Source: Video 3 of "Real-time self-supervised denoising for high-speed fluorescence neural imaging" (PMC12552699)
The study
The authors present FAST, a small neural network trained on the noisy recordings themselves to remove noise from fluorescence movies of neural activity. They test it on calcium, voltage and volumetric imaging in mice and zebrafish.

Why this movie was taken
It is the single-cell voltage imaging test, using a previously published recording. One neuron in layer 2/3 of the mouse cortex, in vivo, expresses the fluorescent voltage indicator QuasAr6a (shown in green) and is recorded by patch clamp at the same time. Imaging is by structured illumination at 1000 Hz. Top: electrophysiology trace (Ephys). Middle: unprocessed image and fluorescence trace (RAW). Bottom: the same data after processing (FAST). The full traces stay on screen; a small blue marker appears to show the current time. The white arrow and red-boxed inset are not explained; they probably show the site giving the trace. The clock runs from 2.600 to 2.976 s; playback is slowed about 32-fold. Scale bar 10 µm.

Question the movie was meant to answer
How do the raw and processed images and fluorescence traces compare with each other and with the electrical recording?

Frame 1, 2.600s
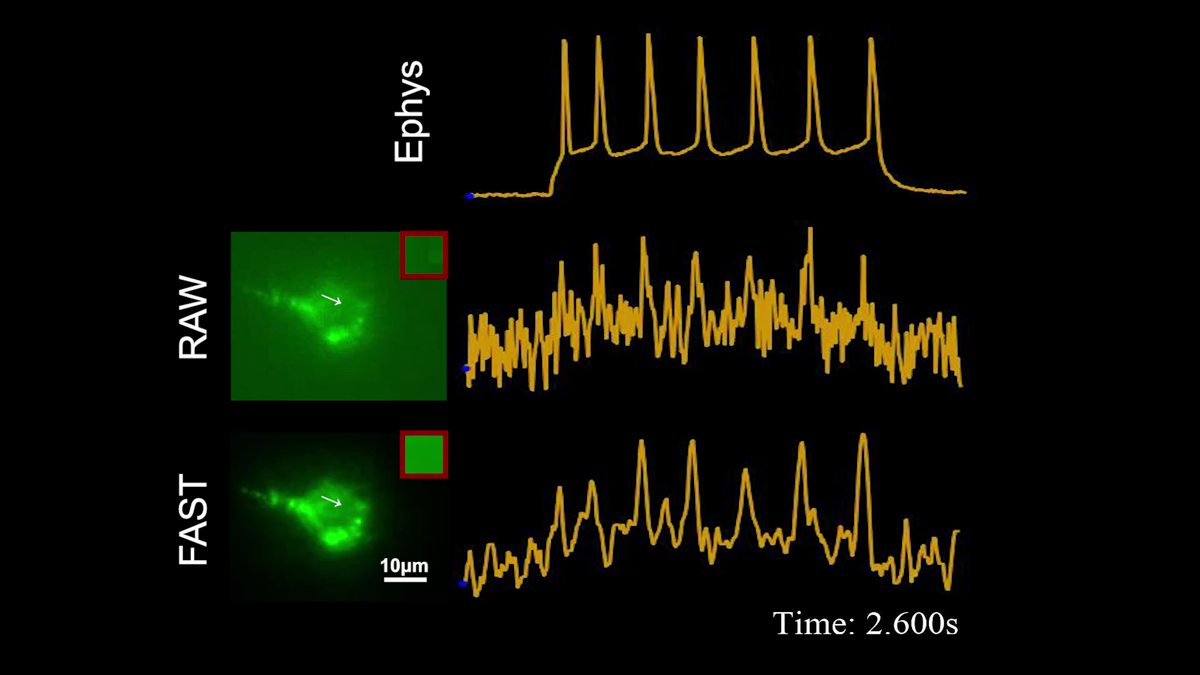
This layer 2/3 cortical neuron carries its signals as changes in membrane voltage. When inward current depolarizes it to threshold, voltage-gated sodium channels open and drive a millisecond-scale spike, then sodium-channel inactivation and potassium current repolarize it. QuasAr6a, a voltage indicator derived from a microbial rhodopsin, sits in the membrane and is known to brighten on depolarization, so the light should follow the voltage that the patch pipette measures directly. The indicator outlines a soma roughly 15 µm across with one tapering process, probably the apical dendrite. The dim centre is probably the nucleus, and the bright patches around it may include indicator retained inside the cell.

The neuron is now at rest, with the time marker on the flat, low electrical baseline. The fluorescence fluctuates here without any matching voltage change, so these wiggles are mostly noise; they are smaller after FAST but not gone.

The full traces already show the coming test: an abrupt, sustained depolarization, probably injected current, carries seven spikes whose intervals lengthen, the mark of spike-frequency adaptation. At 1000 Hz each spike spans only a few exposures, so few photons report it. The question is whether each optical peak matches a real spike.

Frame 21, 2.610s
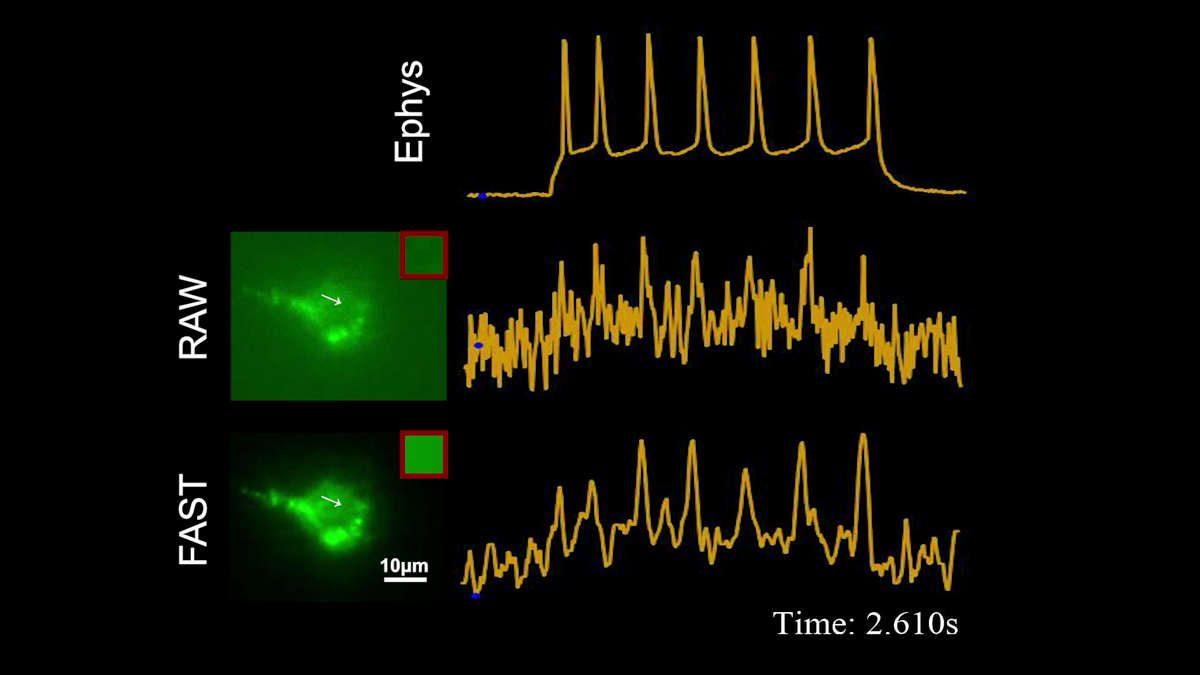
The neuron stays at rest for these 10 ms, with the patch electrode reading a flat baseline and no spike or synaptic potential visible at this scale. Resting potential is generally held by potassium leak and the ion gradients that pumps maintain. Cortical neurons in vivo often show ongoing synaptic fluctuations, so this flat stretch probably reflects a quiet moment with little input.

The QuasAr6a signal nevertheless moves. The raw trace jumps between high and low values within a few milliseconds, as expected from photon counting noise. The FAST trace climbs by about 2.606 s, then falls well below its starting level at 2.610 s, to one of its lowest points, while the raw value is mid-range. That smoother swing could pass for a small subthreshold potential, but the electrode shows none, so it is probably leftover noise. Small FAST deflections therefore cannot be read as membrane voltage on their own. The labelled soma and process look unchanged.

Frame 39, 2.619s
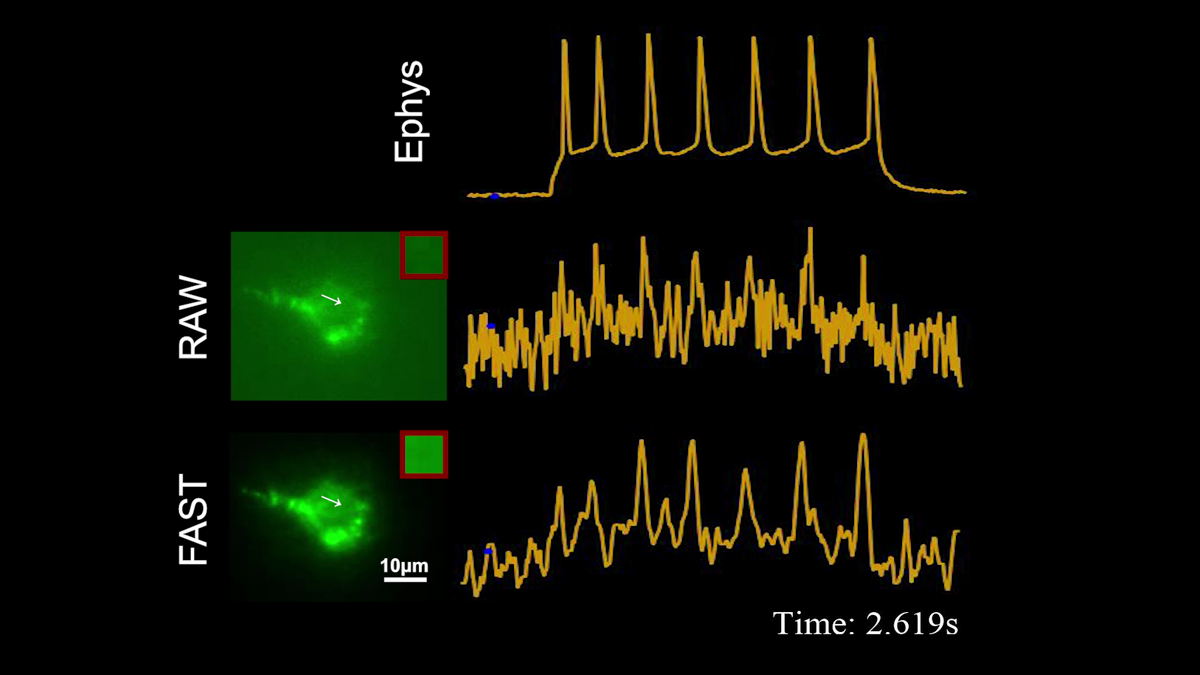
The neuron is still at rest, with the patch electrode flat and no spike or synaptic potential showing at this scale. Its voltage-gated sodium channels are presumably almost all closed, and small leak currents balance at the resting potential.

The optical signal again moves without the membrane. The raw value goes from high at 2.612 s to low at 2.613 s, while FAST stays near its trough. FAST then climbs between about 2.616 and 2.619 s, back to the height it reached at 2.606 s. A soma is nearly isopotential, so a real depolarization of the somatic membrane should reach the pipette almost at once. Blood-flow changes are generally too slow to explain a 3 ms rise, so leftover photon noise is the likeliest cause.

This swing is nearly as tall as the rise of the weakest FAST spike peaks. What sets it apart is its level, which remains below all seven spike peaks. The cell's labelled shape is unchanged.

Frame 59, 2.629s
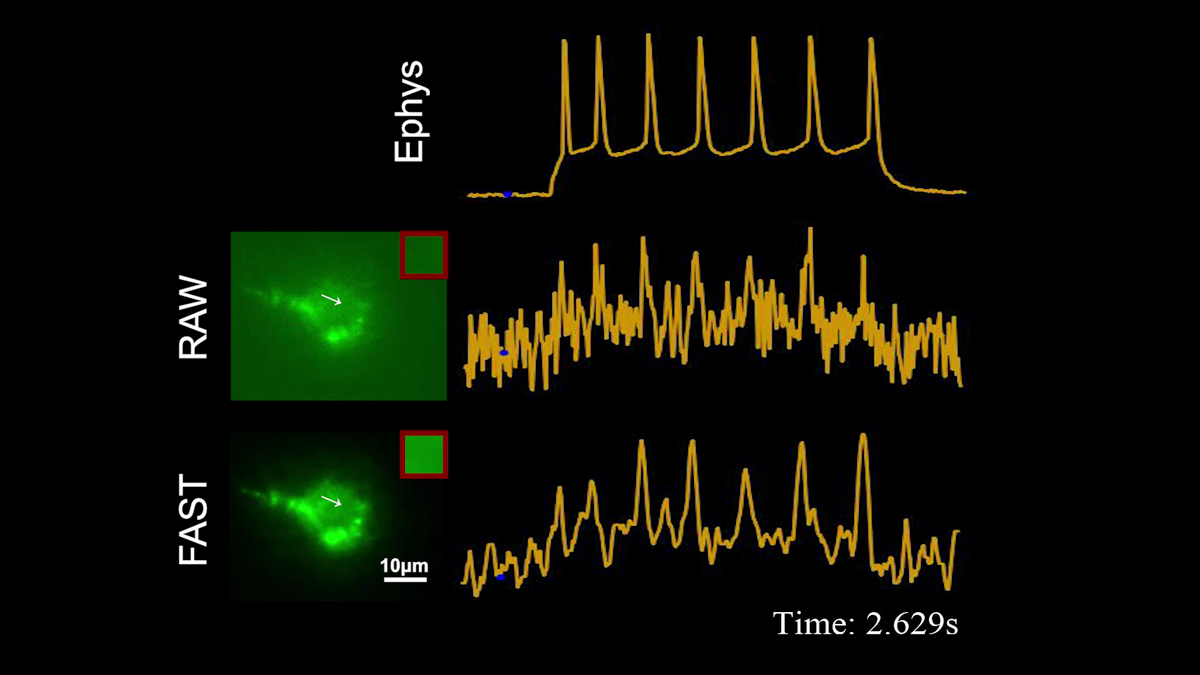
The neuron stays at rest, with the patch electrode flat and about 33 ms left before the depolarizing step. No net current large enough to move the somatic voltage at this scale is flowing.

The FAST signal holds a raised plateau until about 2.624 s, about 5 ms after its rise, then drops within roughly 2 ms and stays low to 2.629 s. Taken alone, the drop might suggest inhibition, such as chloride entering through GABA-A receptors, but a somatic hyperpolarization should appear at the pipette. Photobleaching would usually dim the indicator gradually, so leftover noise remains likelier.

The raw signal is low at 2.622 s, high at 2.624 s and very low at 2.626 s. FAST barely follows the first dip, probably because it draws on neighbouring frames. That would suppress frame-to-frame noise but could spread what remains into slower, more voltage-like swings.

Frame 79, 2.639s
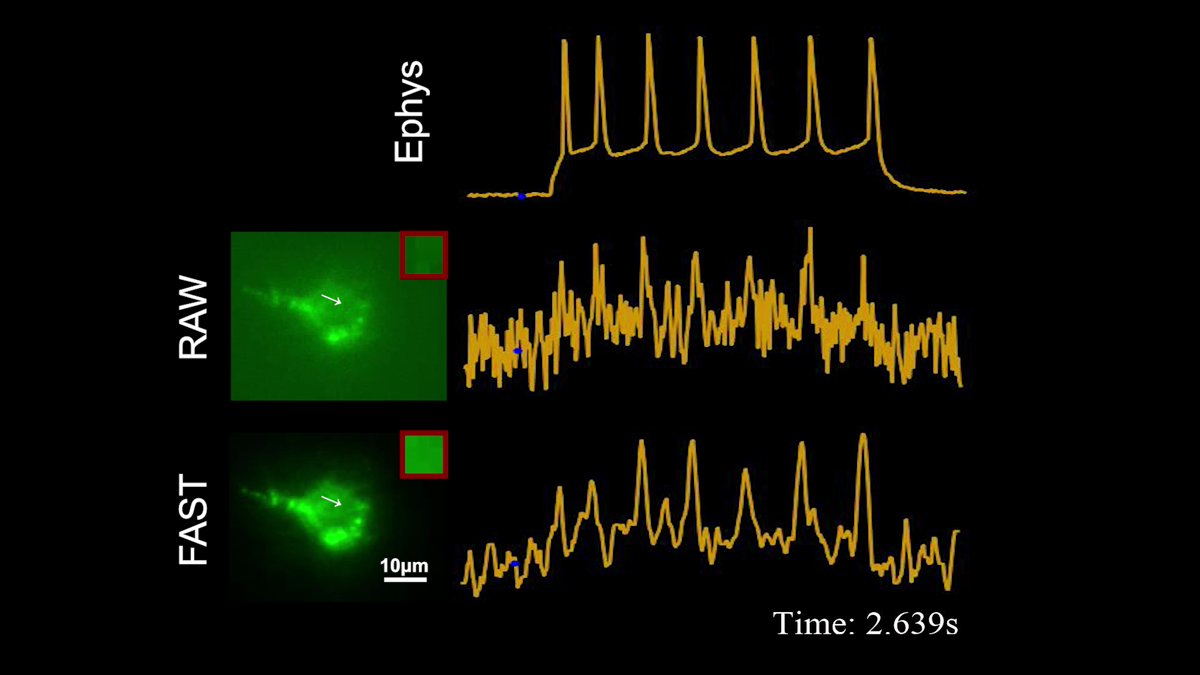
The neuron is still at rest: the patch electrode stays flat, with about 20 ms to go before the depolarizing step. Its membrane stores charge like a capacitor and leaks it through resting conductances, so without spikes or strong currents its voltage should change gradually. This cell shows that later in its own electrical trace, where the voltage takes tens of milliseconds to settle after the last spike.

The raw QuasAr6a signal moves much faster. It is high at 2.632 s, near its floor at 2.634 s and mid-range at 2.636 s. Passive membrane could hardly swing that far both ways in 4 ms, and the pipette sees nothing, so this is probably photon noise.

FAST barely responds to the high-low swing, which supports the idea that it draws on neighbouring frames. It still drifts from its low at 2.629 s to a modest level by about 2.636 s, then dips slightly, again without matching voltage.

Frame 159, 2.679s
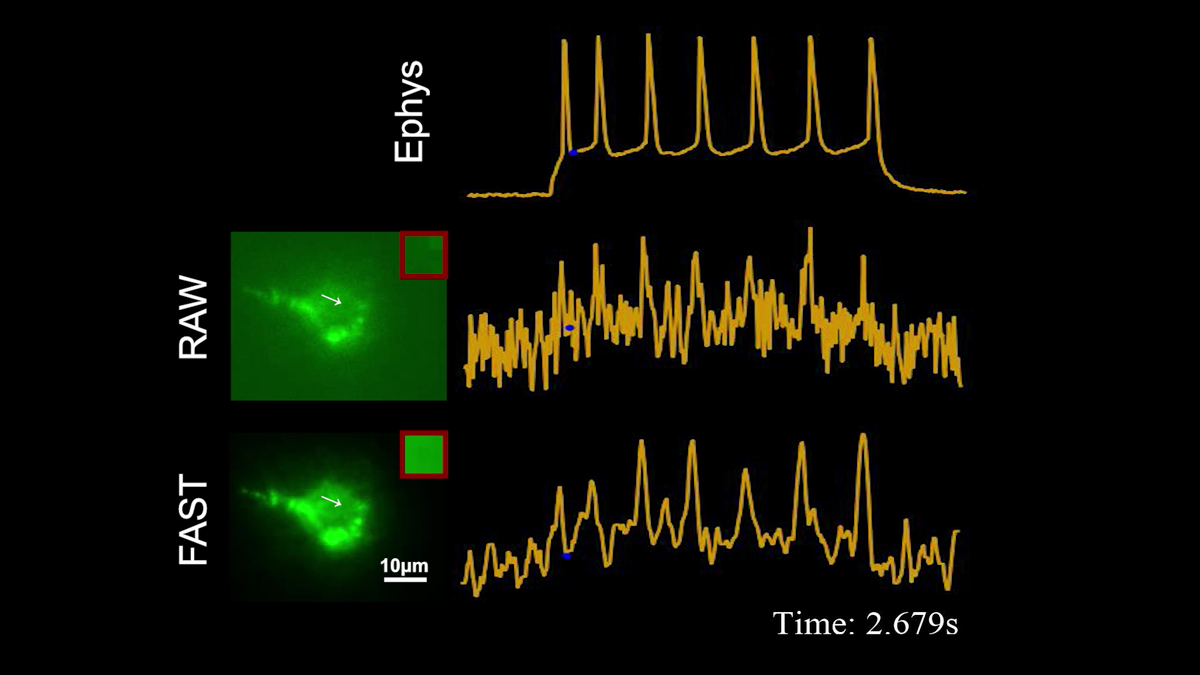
The neuron leaves rest and fires its first spike. Depolarizing current, probably injected, begins at about 2.662 s, and the electrode shows the membrane charging for roughly 10 ms. It then crosses threshold and peaks near 2.672 s. Sodium channels presumably drive the upstroke, and their inactivation plus potassium current end it. The membrane falls only to a raised plateau, about a quarter of the way from rest to spike peak, because the current continues.

QuasAr6a reports this spike: raw and FAST both peak within a millisecond or two of the electrode, and FAST stands out better from its baseline. The subthreshold voltage is less reliable in these traces. FAST at 2.666 s, during charging, is no higher than at 2.652 s, at rest. At 2.679 s it drops back into its resting range while the cell stays depolarized, so that dip is probably residual noise.

The pictured soma, averaged as a whole, is cleaner: it brightens gradually from about 2.670 s, like the charging membrane, then sharply by 2.679 s. The picture therefore runs about 8 ms behind the traces, probably a display offset, because the indicator's own trace keeps time with the electrode.

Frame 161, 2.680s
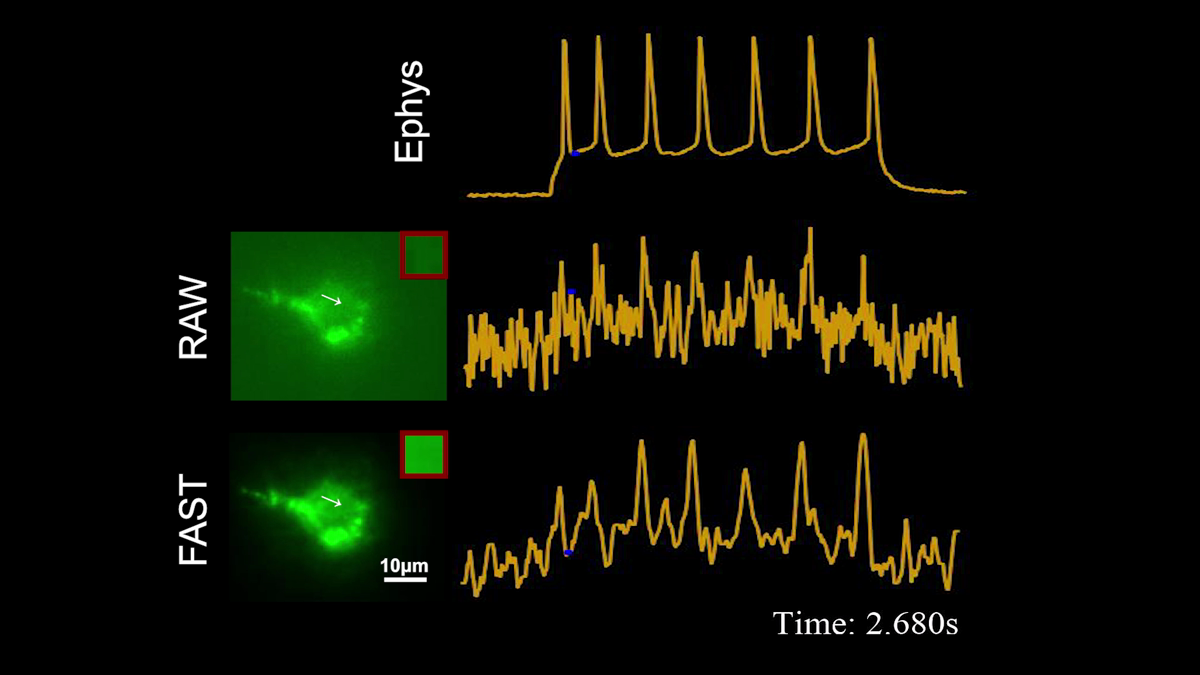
The neuron stays between its first and second spikes, held on the depolarized plateau by the continuing, probably injected, current. Over this 1 ms the electrode shows almost no voltage change. The next spike is still about 18 ms away. Underneath, sodium channels inactivated by the first spike are probably recovering and spike-activated potassium channels closing, so the steady current can gradually bring the membrane back to threshold.

The raw QuasAr6a trace nevertheless jumps from mid-range to a peak above almost everything it reached before the first spike, though below its first-spike peak. A somatic spike would be unmistakable at the pipette, so this is probably mostly photon noise on top of a modestly depolarized membrane. A low raw threshold would count it as a false spike. FAST barely rises, correctly rejecting the jump, but it remains near its trough and so still understates the sustained depolarization.

The pictured soma is now near its brightest for the first spike, 8 ms after the electrode's peak. Given the picture's delay, this is that spike shown late, not a second one.

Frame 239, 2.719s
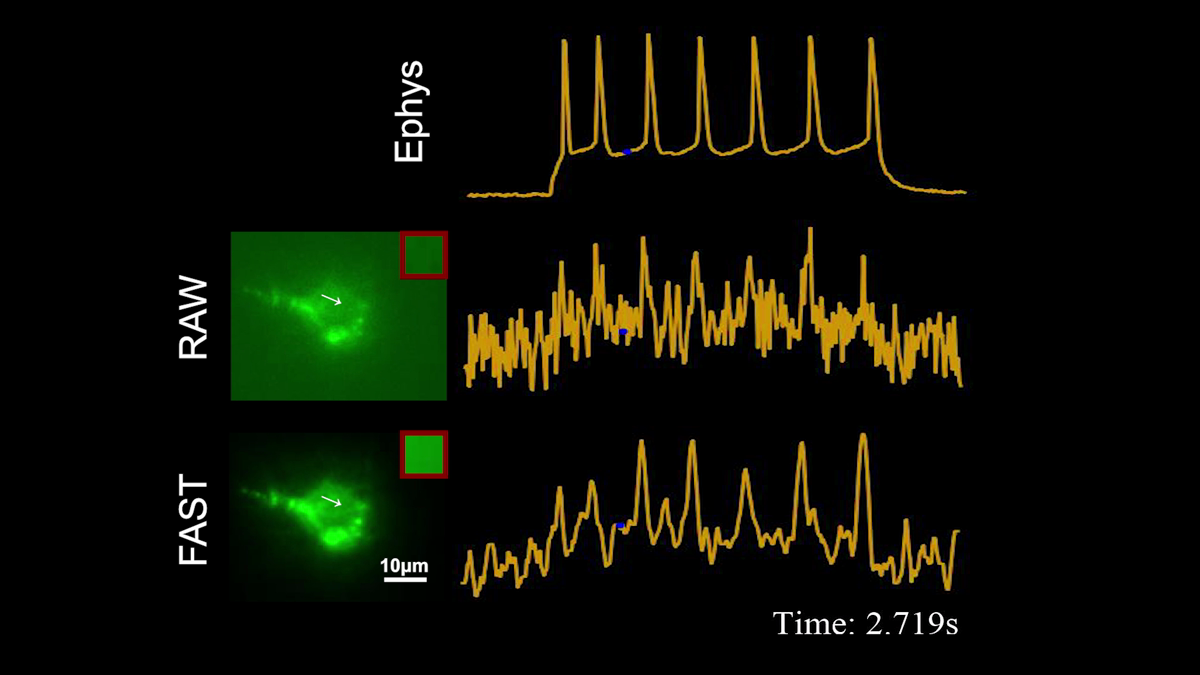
The neuron fires its second spike, about 26 ms after the first, then falls back to the depolarized plateau. The electrode climbs slowly to threshold, peaks near 2.698 s and is still well above the plateau at 2.700 s. This spike falls more slowly than the first, probably because some repolarizing potassium channels have inactivated. After a shallow low near 2.710 s, the membrane is climbing again by 2.719 s. The next spike is about 17 ms off, so the interval lengthens to roughly 38 ms, consistent with building potassium current or incomplete sodium-channel recovery.

QuasAr6a reports the spike on time in both traces. Raw adds a second peak near 2.704 s, when the membrane is largely repolarized, and FAST merges it away. FAST's broad shoulder near 2.690 s exaggerates the gentle pre-spike climb, while its trough near 2.710 s returns to resting levels despite continued depolarization.

The soma as a whole does better. Its pictured brightness peaks near 2.706 s, again about 8 ms late, and between spikes it stays on a raised level even without FAST. The indicator therefore carries the subthreshold voltage, and the false return to rest probably belongs to noise in the plotted signal.

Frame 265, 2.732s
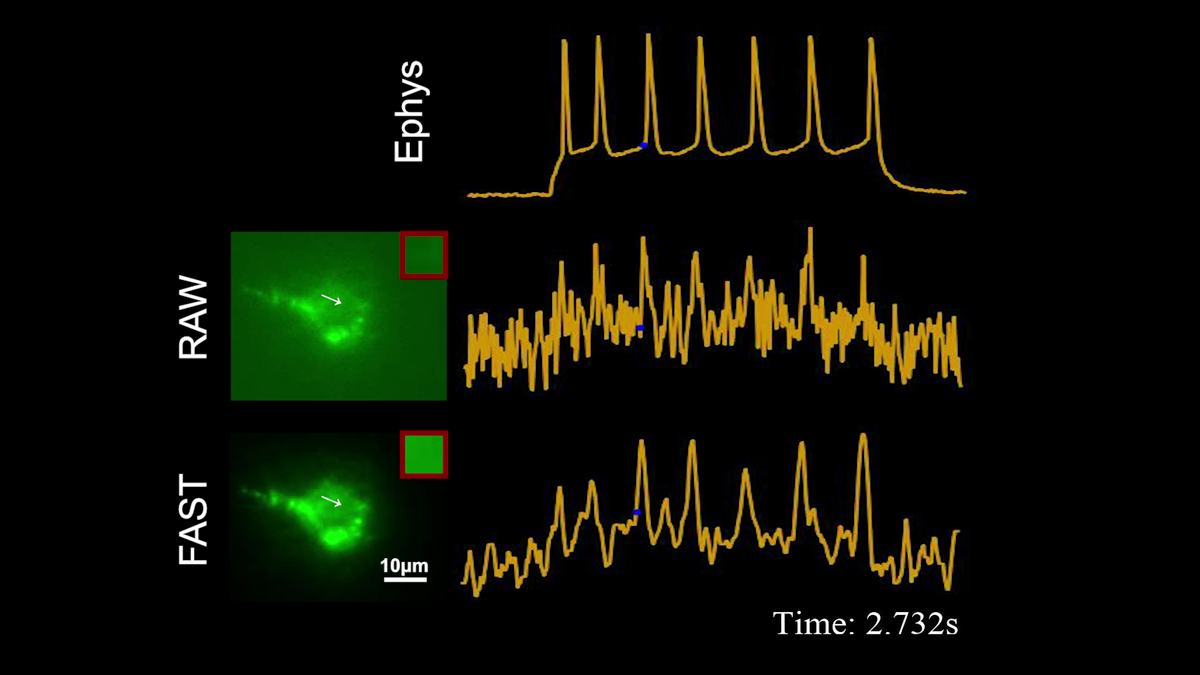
The neuron makes its final approach to the third spike. The electrode climbs gently through these 13 ms and steepens toward the end, so by 2.732 s the membrane is at the foot of the spike, which peaks about 4 ms later. The steady current probably now outweighs fading potassium current left from the second spike. As threshold nears, a few sodium channels start to open, each adding inward current that recruits more, and that feedback would explain the steepening.

QuasAr6a brightness in FAST stays above nearly its whole resting range, dipping only slightly near 2.724 s, so here it does reflect the sustained depolarization that it missed at 2.712 s. Raw still swings widely, from high at 2.721 s to low at 2.724 s.

At 2.732 s FAST has begun its spike rise while raw is only mid-range and the electrode has barely turned upward. FAST probably borrows light from later frames, which could widen spikes and make them seem to start early.

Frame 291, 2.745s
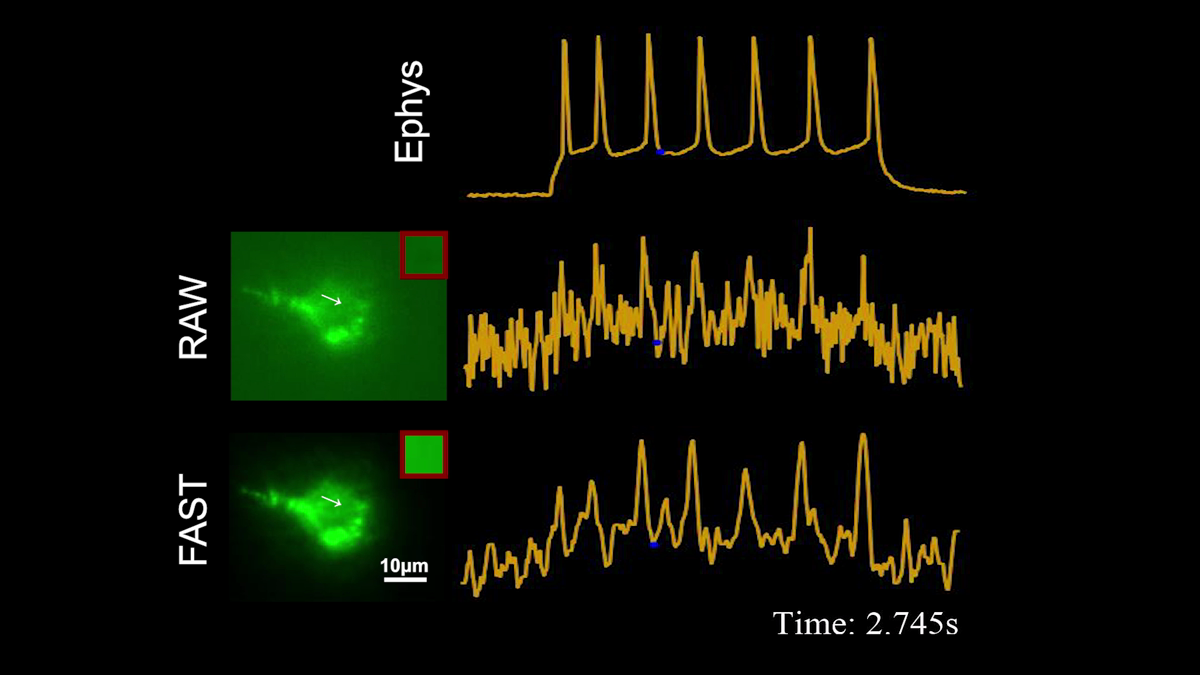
The neuron fires its third spike and returns to the depolarized plateau. The electrode is still near the foot at 2.734 s and peaks by 2.736 s, as expected when sodium channels recruit each other. Repolarization is slower: about half the height remains at 2.740 s, and the plateau is nearly regained by 2.743 s. Sodium channels are probably inactivating quickly while potassium channels, some already inactivated by earlier spikes, restore the voltage gradually.

QuasAr6a follows this spike well. FAST falls almost in step with the electrode, and its spike is only slightly wider. Raw and FAST are both well up the rise at 2.734 s, so the early start may partly be a small timing offset between optical and electrical traces as well as FAST borrowing later frames.

FAST's peak is clearly taller than its first two, although the electrical peaks are nearly equal. Averaged over the soma, the pictured brightening peaks near 2.744 s at almost the same height as for the second spike. The mismatch therefore probably comes from noise in the plotted signal, whose height is not a reliable measure of spike voltage. By 2.745 s both optical traces are back within their resting range, again understating the plateau.

